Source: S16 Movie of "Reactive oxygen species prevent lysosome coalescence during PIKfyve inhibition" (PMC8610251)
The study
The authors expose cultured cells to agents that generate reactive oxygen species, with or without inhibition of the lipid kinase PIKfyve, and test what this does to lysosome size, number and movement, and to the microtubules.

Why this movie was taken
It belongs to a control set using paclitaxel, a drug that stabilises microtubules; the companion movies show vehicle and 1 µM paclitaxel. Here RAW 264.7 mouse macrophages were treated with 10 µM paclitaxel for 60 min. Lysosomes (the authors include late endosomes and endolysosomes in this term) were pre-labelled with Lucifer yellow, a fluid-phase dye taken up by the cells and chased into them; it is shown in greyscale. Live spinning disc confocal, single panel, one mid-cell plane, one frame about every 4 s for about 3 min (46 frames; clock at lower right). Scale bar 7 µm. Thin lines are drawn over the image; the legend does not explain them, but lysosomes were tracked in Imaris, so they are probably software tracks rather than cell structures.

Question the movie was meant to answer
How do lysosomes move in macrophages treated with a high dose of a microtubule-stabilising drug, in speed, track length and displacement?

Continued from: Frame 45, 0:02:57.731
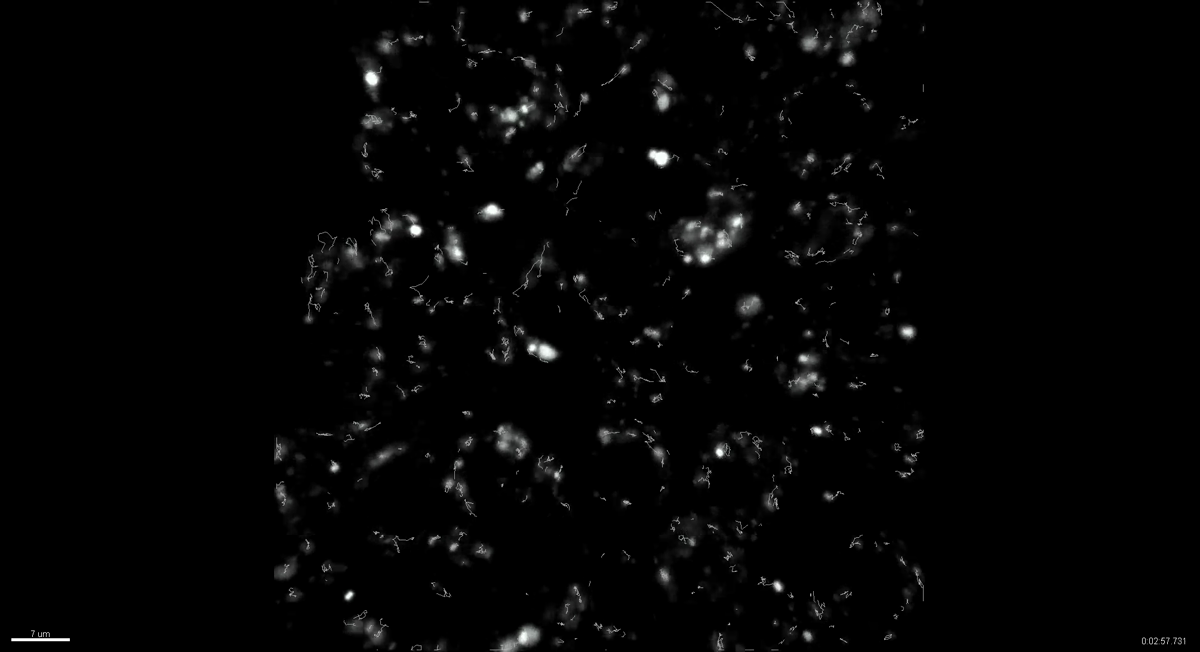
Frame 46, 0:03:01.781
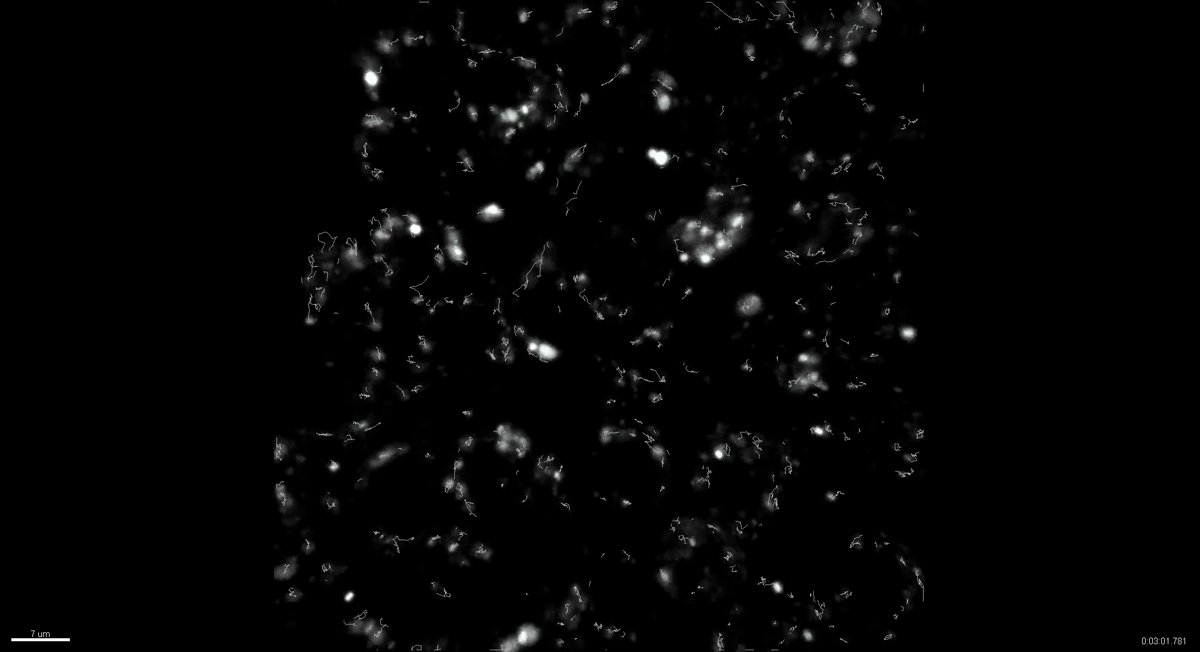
The lysosomes make only small steps in this last 4 s, with no long-range run, fusion or dispersal visible. Most bright ones stay within roughly 0.3 µm of where they were, barely more than the uncertainty in locating them, so this interval alone cannot distinguish motor pulls from passive jostling.

The clearest shift is at the edge of the dense cluster, where a small lysosome moves perhaps 0.3-0.4 µm away from a bright neighbour that hardly moves. That supports local rearrangement within a group that still holds together. The brightest lysosome keeps its companion beside it, and the large elongated lysosome stays next to its own neighbour. Both pairs remain distinguishable, which favours persistent docking or tethering over completed fusion.

The lysosome that recently travelled about 1.2 µm cannot be said to have stopped or continued on so short a sample.

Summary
Macrophage lysosomes move as motors pull them along microtubules, while tethering and crowding hold them back. In these paclitaxel-treated cells, lysosomes mostly stepped within small territories: a typical one shifted about 0.4 µm net per 20 s, in differing directions, and perinuclear arcs and one dense cluster kept their places throughout. Some moved farther. One crept about 1.4 µm beside its perinuclear arc by 1:17, then nearly stalled by 1:37. Two dim lysosomes followed each other along a common path for about 3 µm each between about 0:50 and 2:37. Others went out and back on one line: a bright spot returned 1.6 µm to its neighbour (1:17-1:37), and an arc lysosome undid its own shift by 2:37. Over the full 3 min, several easily followed lysosomes ended roughly 1-2.5 µm from their starting points, and others barely moved.

Contacts lasted. A small lysosome reached a large one by 0:20 and stayed 1.6-1.9 µm away, centre to centre, to the end, moving with it by 2:17. The brightest lysosome and its companion parted to about 2 µm near 0:40, closed to 1.5 µm by 0:57, then stayed together while the companion swung about 75° around it. A different elongated structure resolved into adjoining bodies by 1:37. No fusion could be established. One lysosome brightened at 1:57, faded within 4 s and brightened again near 2:50, most likely by moving through the focal plane.

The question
Largely answered for this field. After 10 µM paclitaxel, lysosomes still move, but mostly with short net displacement: compare 0:00 with 3:01, where many bright lysosomes and the dense cluster remain near their starting places. Frame-to-frame speed averages about 0.04 µm/s, including localisation error. Lysosomes followed throughout had paths of about 4-9 µm but net displacements of 0.4-2.5 µm. Slow directed movement runs at about 0.04-0.08 µm/s, and a single step near 2:50 reaches about 0.2 µm/s. The lines behave as tracks, since lysosomes were seen moving along some of them.

Measured the same way, the companion vehicle and 1 µM movies look much alike: mean speeds of 0.036 and 0.044 µm/s against 0.039 here, and about 0.8 µm net per minute in all three. So the confinement seen here is probably the ordinary state of these cells rather than a drug effect, and this dose did not visibly stop transport. That rests on one field per condition, 4 s sampling underestimates speed and path length, one plane truncates tracks, and a small effect could be missed.

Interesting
1. Lysosomes stay paired without visible merging, at a nearly fixed distance, while one swings around the other or both travel together. This could reflect tethering before fusion or transient kiss-and-run exchange; in HeLa cells, late endocytic organelles can be held together by filamentous tethers or joined by small pores (PMC8186482). Persistence is fairly certain, mechanism uncertain. Load two dyes in separate pulses, or bleach one partner, and watch for content transfer.

2. Slow creep recurs in different cells, sometimes in file and sometimes out and back. It could be motors working against tethers, fast runs averaged with pauses, or lysosomes carried on a shifting microtubule bundle. Moderate confidence in the movement, low in the cause. Image several frames per second with labelled microtubules, then inhibit dynein or kinesin-1, or depolymerise actin.

3. Lysosome layout differs between cells: one packs bright lysosomes into a lasting cluster, while others form arcs. Clusters and arcs also appear in the vehicle movie, so the drug need not cause them. The clustered cell might retain a centrosomal microtubule array, contain bundles that trap lysosomes, or differ in cell-cycle stage. Stain tubulin, centrosomes and DNA, and score clustering across doses in whole-cell stacks.

